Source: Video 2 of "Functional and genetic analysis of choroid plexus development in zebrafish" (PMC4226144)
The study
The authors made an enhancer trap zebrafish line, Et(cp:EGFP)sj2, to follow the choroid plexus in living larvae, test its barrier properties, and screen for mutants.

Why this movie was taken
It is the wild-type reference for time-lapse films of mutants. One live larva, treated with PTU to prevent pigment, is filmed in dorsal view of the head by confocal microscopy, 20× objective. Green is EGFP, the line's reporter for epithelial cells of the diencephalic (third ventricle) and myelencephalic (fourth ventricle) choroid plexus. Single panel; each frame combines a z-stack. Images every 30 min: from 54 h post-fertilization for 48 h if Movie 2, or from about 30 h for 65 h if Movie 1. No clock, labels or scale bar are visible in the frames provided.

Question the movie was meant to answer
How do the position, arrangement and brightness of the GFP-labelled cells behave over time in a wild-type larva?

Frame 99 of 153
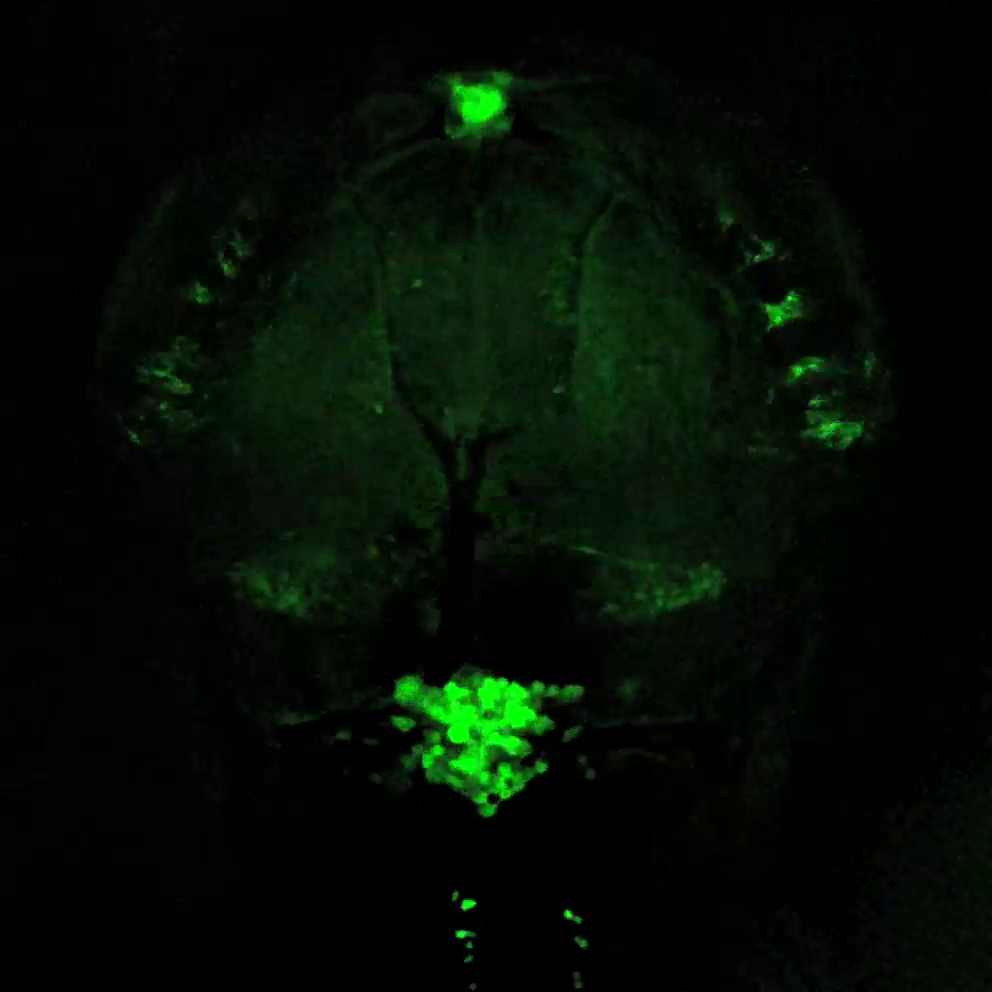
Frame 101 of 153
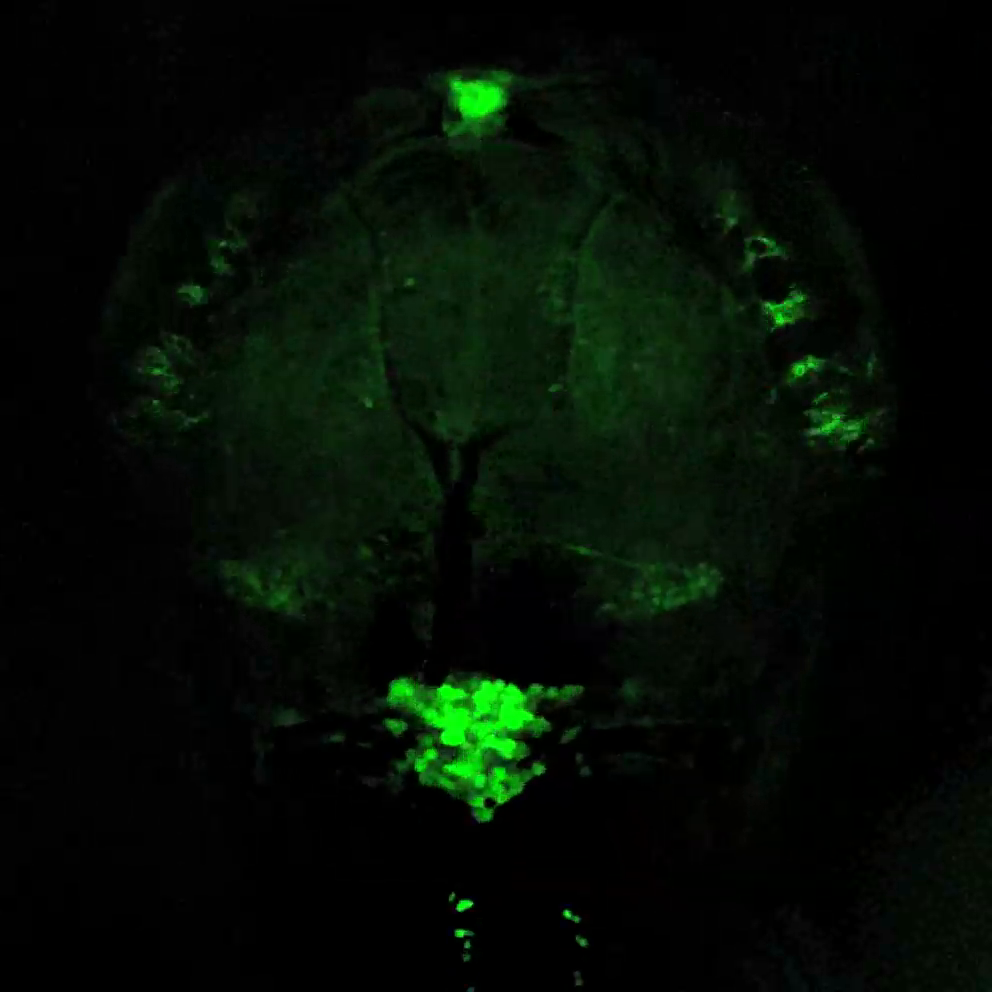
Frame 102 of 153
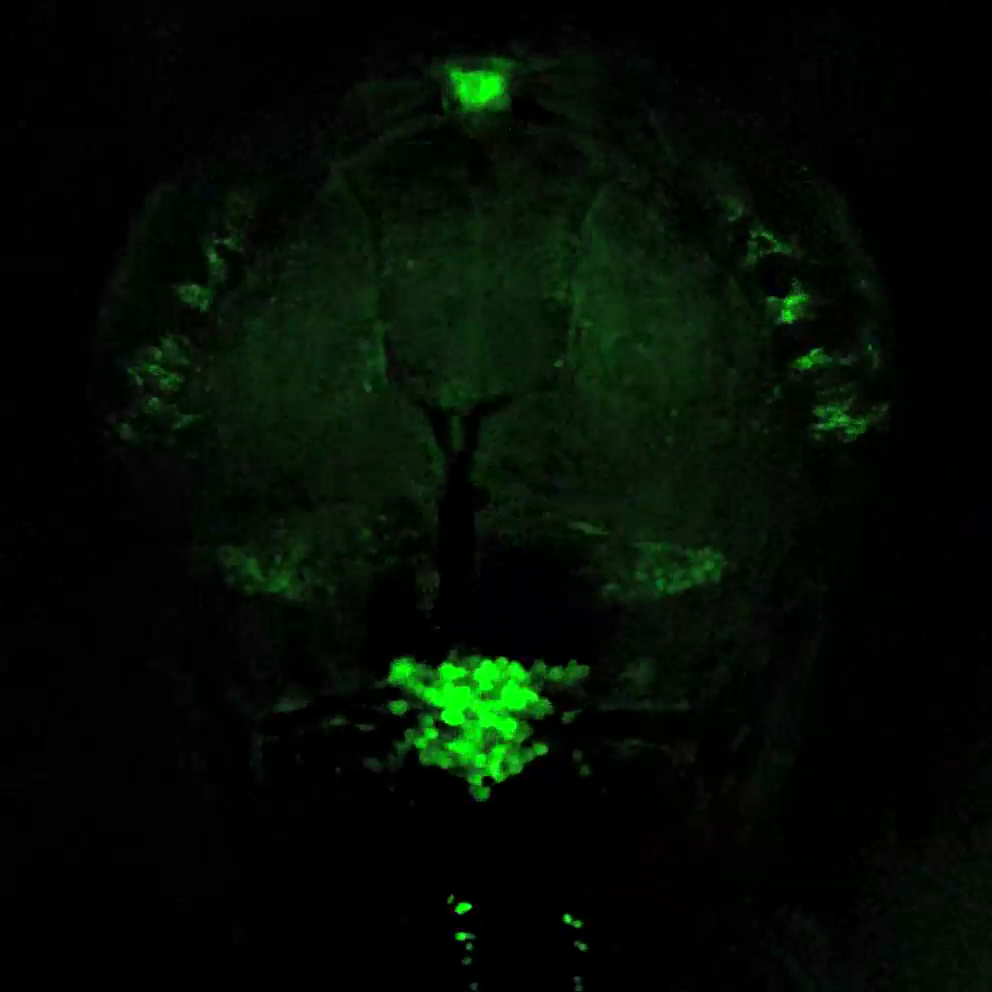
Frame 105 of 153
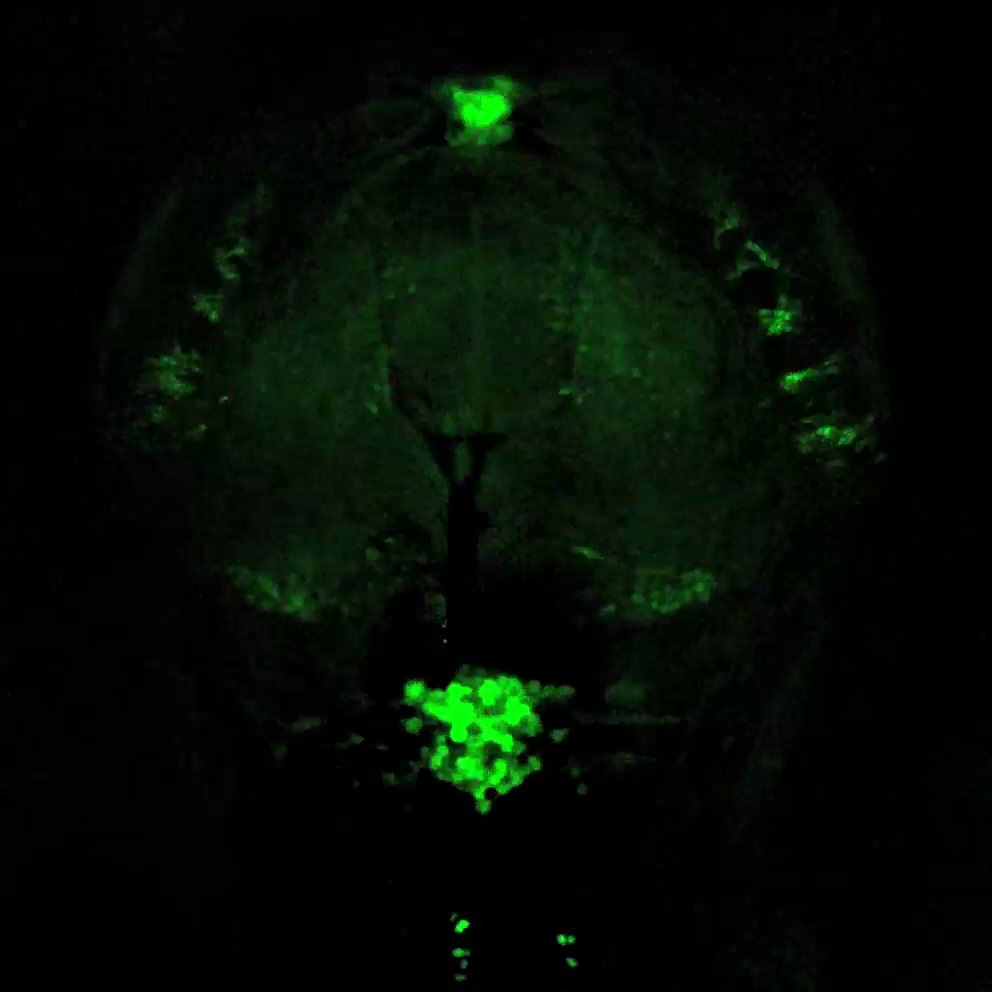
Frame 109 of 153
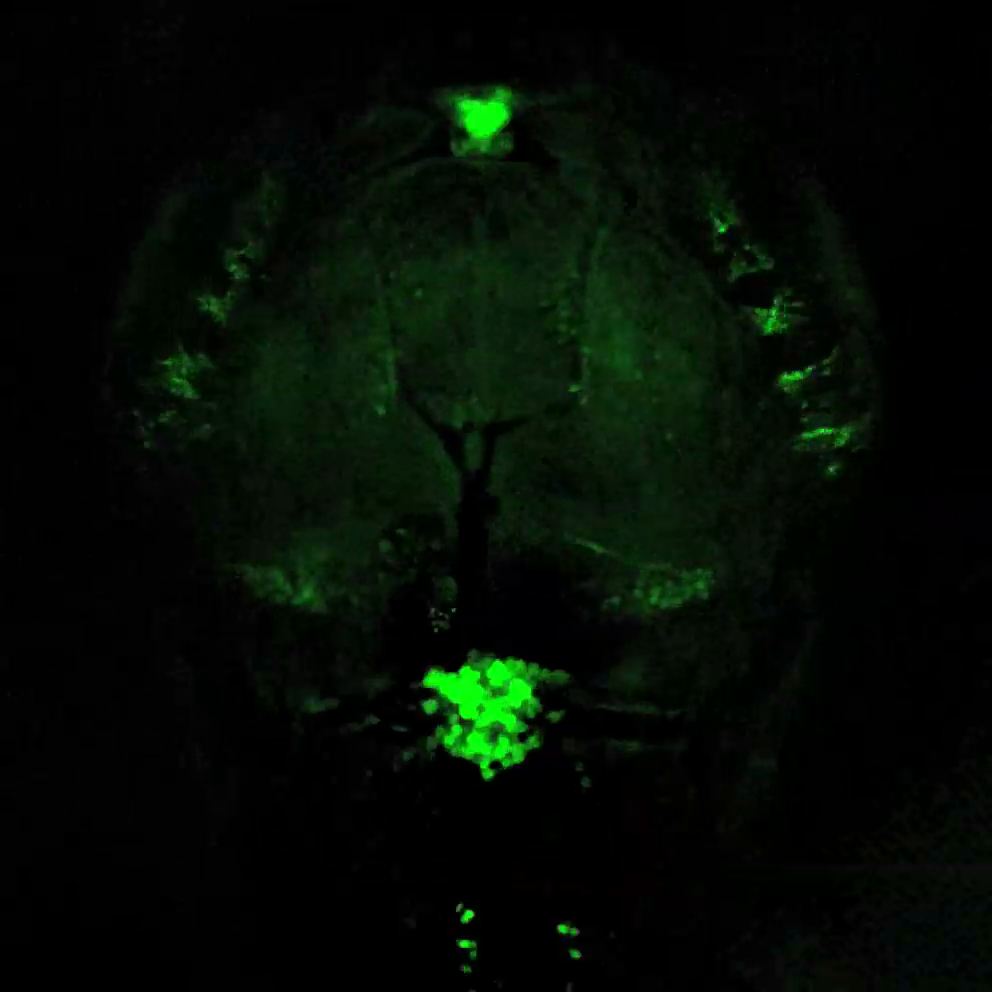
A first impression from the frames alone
The plexus tightens in a late step and stays tight. Frames: after a long plateau in width, the labelled sheet narrows by about a fifth and shortens by about a tenth over a few half-hour images. The left knob closes against the main cluster, the rear tip moves forward, and the sheet re-expands only slightly by the end. Eye spacing hardly changes, and the bright cells keep their order. Inference: slow convergence would not give a plateau followed by a step. It could be threshold-like junctional contraction, delamination or doming of the sheet into the ventricle, or relaxation of a stretched ventricular roof after a pressure loss. Abrupt head pitching in frames 97-105 makes a passive or postural cause quite possible.

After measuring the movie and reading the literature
Hindbrain choroid plexus abruptly tightens in one larva
In one wild-type zebrafish larva, marked cells of the fluid-making tissue over the hindbrain drew about a quarter closer together within about an hour and a half, as a brief widening of the head reversed; the cause was not tested and the event was not clearly seen in five other films.

What could not be tested comes first. There are no z-stacks, ventricular dye, membrane marker or repeat wild-type larvae, so the cause of this event is unknown. What follows concerns one animal.

The film has 97 distinct frames and so fits Supplementary Movie 2. From about 77 to 84.5 hpf, individually followed cells of the hindbrain plexus kept nearly constant separations. Between frames 104 and 109, about 86.5 to 88 hpf, all four measured distances fell, ending 21-28% below the plateau in both directions, and they recovered only partly by the end. Two unsaturated cells outside the cluster also came together by 22%, so saturation is not the explanation.

The first reader's observation therefore holds, with two corrections. The fall is larger and more nearly equal in both axes. And the head was not steady: cerebellar spacing rose from 395 to 431 px and returned to 400, with eye spacing changing likewise. One measure weakens the step: brightness-weighted lateral size had been rising since about frame 70, and fell back only to about its earlier value.

I favour, at about 50%, a transiently spread ventricular roof that slackened or folded. The timing of the head widening and the convergence of both detached cells support this. Other results do not. The plexus was stretched only slightly, it stayed small after the cerebellum returned, the cerebellar dimming came 1.5-2 h before the main fall and never recovered, and one long head distance stayed 3% shorter. Isolated-cell sizes are too noisy to separate constriction from folding. A rigid tilt does not explain shortening in both axes, but a change in local curvature could. Active contraction remains possible at about 20%. New greyish specks hint at local damage without showing it.

No clear repeat was found in 0 of 5 other films. That negative is limited: Video 1 is saturated and oblique, Videos 3-6 are mutants, Video 5 was poorly sampled, and Video 6 gave a larger but erratic fall that I could not resolve. Video 7 was not opened.

The source paper states that the plexus is compact by about 72 hpf with no additional changes by 96 hpf; Figures 1, 6 and 7 and the supplement show no size time course. The nearest work, PMC2525818, describes slow tightening to 144 hpf. Only the abruptness in this single larva is left as new. I put a real developmental step at about 10% and interest as low to modest.

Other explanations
1. Active step in plexus development (junctional contraction, delamination, doming), about 20%. For: persists after the head recovers; falls in the known coalescence period. Against: not clearly repeated, gradual narrowing in Video 1, coincident head-wide change. Untested: myosin, membranes, other larvae.
2. Tilt, curvature or depth-projection change, about 20%. For: head geometry shifts at the same time; frames are extended-depth-of-focus composites; front plexus to cerebellum distance stays 3% shorter. Against: a rigid tilt foreshortens one axis, but both fell 21-28%; cerebellar spacing 405 (97) and 400 px (109), and front plexus to trunk dot 773 and 773 px, agree before and after; that trunk distance had earlier drifted 814 to 773 px (frames 73-97) without changing plexus distances. Local curvature is not excluded.
3. Local injury or declining larva, about 8%. For: lasting cerebellar dimming and new greyish specks (0 px in 7 sampled frames 73-99, 75 px at 109, 112 at 113). Against: tracked cells persist. Limits: the speck window was fixed while the head moved, counts at 102 and 104 include plexus edge, and one faint speck is visible by eye at 97.
4. Display, saturation or duplicate-frame artefact, about 2%. Against: the two unsaturated detached cells show the same fall.

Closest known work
Nearest, PMC2525818 (passages read): SqET33-E20 zebrafish; third phase 48-144 hpf is active coalescence, the sheet 'slowly transformed' into the plexus, and Fig. 1 legend says ChP tightens. Same: tightening at this age. Differs: slow; the 66-144 hpf part is stated as not shown; no abrupt step in the passages read.
PMC2528000 (passages read): EtMn16 cells coalesce over 3-4 dpf, tight by 5 dpf. Same direction and age; separate daily views.
Abstracts only: PMC6008045 (ear endolymphatic sac, slow inflation and rapid deflation; analogy only), PMC6395062 (4th-ventricle roof), PMC4915066 (ventricle CSF movement), PMC11906067 (hindbrain ventricle inflation).
Left as new: only the abruptness and its coincidence with transient head widening, in one larva. Neither full text nor supplementary movies of these papers were checked.

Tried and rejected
Optical-flow strain: output ended at frame 97, before the step; not used. Mask width before frame 60: unstable as side cells connect and disconnect, so cells were tracked. Video 1 mask height drop at frames 107-110: cell field essentially unchanged by eye, so a segmentation artefact. Video 6 fall at 77-81: unresolved. Eye centroids rest on patchy bright spots, so cerebellar edges were preferred. My earlier argument that gaps closed without cells shrinking is withdrawn as too noisy.

